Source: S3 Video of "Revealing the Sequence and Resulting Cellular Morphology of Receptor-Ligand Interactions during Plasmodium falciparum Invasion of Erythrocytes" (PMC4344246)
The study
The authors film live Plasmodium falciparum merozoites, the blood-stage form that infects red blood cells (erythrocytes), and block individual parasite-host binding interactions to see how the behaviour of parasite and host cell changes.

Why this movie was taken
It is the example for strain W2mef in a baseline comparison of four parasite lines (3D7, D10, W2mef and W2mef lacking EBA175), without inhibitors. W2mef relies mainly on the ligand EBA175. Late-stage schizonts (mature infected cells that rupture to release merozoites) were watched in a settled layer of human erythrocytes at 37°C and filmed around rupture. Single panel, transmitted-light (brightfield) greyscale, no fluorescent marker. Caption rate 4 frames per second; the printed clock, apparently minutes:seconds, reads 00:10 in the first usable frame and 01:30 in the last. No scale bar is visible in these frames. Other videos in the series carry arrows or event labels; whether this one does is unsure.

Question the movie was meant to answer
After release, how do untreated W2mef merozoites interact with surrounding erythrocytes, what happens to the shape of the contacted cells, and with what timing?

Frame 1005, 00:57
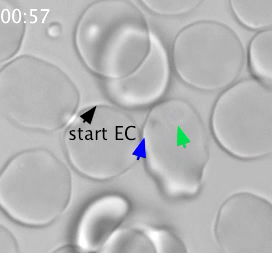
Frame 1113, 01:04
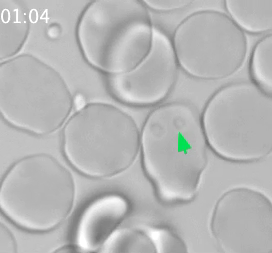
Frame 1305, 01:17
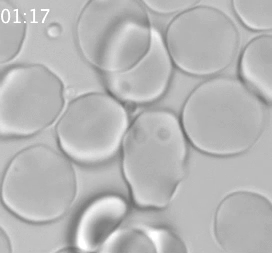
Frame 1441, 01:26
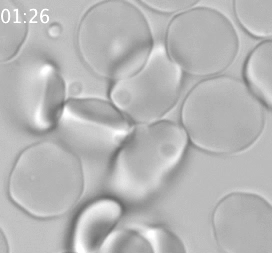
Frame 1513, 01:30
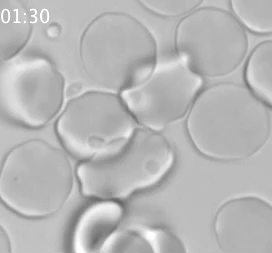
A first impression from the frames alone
The group tilt may be one very strong late deformation, ending with an unlabelled parasite-like body at the cell's edge. Seen: a merozoite notches this cell at 01:12-01:14 and then sits in the crevice, and the rim puckers there again at about 01:20. The cell next tips onto its edge with a bright crease ending at the crevice (01:22-01:26), and falls flat within about a second. An eye-shaped body with an adjoining fold is then exposed near its margin with the wavy cell, and remains at 01:30. Inference: the notes treated the tilt as coupling or crowding. The order of engagement, extreme folding, abrupt release and a body near the margin also resembles the deformation-then-entry sequence labelled elsewhere, more than 80 s after egress. The body could instead be the wavy cell's second parasite, which is lost from view at about the same time, or a merozoite trapped between the cells.

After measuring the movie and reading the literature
Late parasite contact, tipping red cells, unclear ending
About 72 seconds after malaria parasites burst out, one dented a red cell in a tight cluster; the cluster then tipped and settled to show a parasite-sized outline, but this single event cannot show whether a parasite got inside.

The tests that would settle this event cannot be met: the crevice merozoite is not resolved between frames 1363 and 1423, backward tracking of the later body fails at 1447, and brightfield gives no depth. Entry into the centre cell is therefore untested. Everything below concerns one event in one movie.

What is seen matches the first reader's description. A merozoite enters a three-cell crevice at about 01:11, notches the centre cell for about two seconds, and remains there until about 01:20. The cell then stands nearly on edge, and its saturated crease vanishes in about 0.8 s. A closed outline is then visible where the centre and wavy cells overlap.

The tilt is shared. Contrast in the far-left cell's box rises first (frame 1303 or 1312), the centre cell's at 1345 and the wavy cell's at 1372-1375, so the far-left cell leads by 2.2-2.8 s. The lower overlapping cell does not cross the threshold, one of three reference boxes does, and the wavy cell reaches half-maximum before the centre cell, so this index is coarse. Mechanical coupling through touching cells and lodged merozoites is my inference. The order speaks against the crevice merozoite alone driving the cluster, but not against its folding the centre cell.

The outline's identity is open. The crevice merozoite is the leading candidate at about 50%. The wavy cell's second parasite fits poorly, because the body lies 53-64 px from the surviving ring, against 20-22 px between the rings earlier (by eye), but it is not excluded. A folded membrane edge gained weight on re-measurement: the outline begins at 15 x 9 px but lengthens and merges with a fold. Sliding relative to both cells' landmarks fits a trapped object or a fold. Late invasion is about 15%; the absence of echinocytosis says nothing, since filming stops about 18 s after the notch (Fig 4C).

Related folding is ordinary: all three arrow-labelled cells in S2 and one cell in S4 go on edge or fold (by eye), and Fig 5A shows similar cells. The full sequence occurs in 0 of 3 other movies. All source figures and image supplements were viewed; none reports this event. Published work already covers extreme deformation, merozoites bridging two cells and invasion times up to 180 s. What remains new is the tilting order in one cluster. Z-stacks with membrane and parasite dyes, filmed longer, would decide the rest.

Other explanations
1. Late invasion of the centre cell (first reader), about 15%. For: notch at 72 s to body at 86 s fits W2mef means of 12.1 s pre-invasion and 10.4 s internalisation; deformation in W2mef can last to about 65 s (S1 Fig C); 3 of 3 labelled S2 cells fold. Against: body slides relative to the centre cell. The lack of echinocytosis is NOT evidence against: the film ends about 18 s after the notch, and contact-to-echinocytosis in W2mef starts at about 26 s (Fig 4C).
2. Wavy cell's second parasite, about 20%. For: its ring fades by about 1408 and no second ring is clear afterwards. Against: 53-64 px from the surviving ring versus 20-22 px before, too far for a rigid roll with about 20 px thickness; separate dark spot at 1426-1432. The link is broken and the cell deforms, so not excluded.
3. Folded edge of the wavy cell, no parasite, about 30% (raised). For: merges with a fold, lengthens from 15 to 27-35 px, moves with the overlap. Against: closed, ring-like at 1450-1480.
4. Focus sweep: unlikely for the tilt (2 of 3 reference boxes never cross; the third does).
5. Crevice merozoite alone drives the group tilt: disfavoured by onset order, one event only.

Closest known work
PMC4344246 (opened, source): nearest. Same strong folding around engaged merozoites, multiple waves, edge-on cells in Fig 5A; does not describe this late event or the order of tilting in neighbours.
PMC11449297 (opened, passages): merozoites placed between two erythrocytes can attach to both and transmit force; cites mean 38 s from egress to invasion and very few after 180 s. Differs: optical tweezers.
PMC8206130 (opened, passages): 3D folds and membrane recoil before internalisation; passages do not describe neighbouring-cell tilt.
PMC4687929 (opened, passages): score 3 includes extremely strong deformation distant from the merozoite.
Left as new: only the order of tilting in one cluster with an unresolved outline (n = 1).

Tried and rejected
Automatic left-ring track slipped after about 1306. Backward body track failed at 1447. Body-size threshold merged with the fold after 1453, so it does not give a clean merozoite size. One of three reference boxes (top-right) also crossed the tilt threshold, and the lower overlapping cell did not. Earlier statements that the far-left cell led by 'several seconds' and that absent echinocytosis counted against invasion are withdrawn. S4 checked as a possible duplicate of S3 because of identical size and length: different movie.

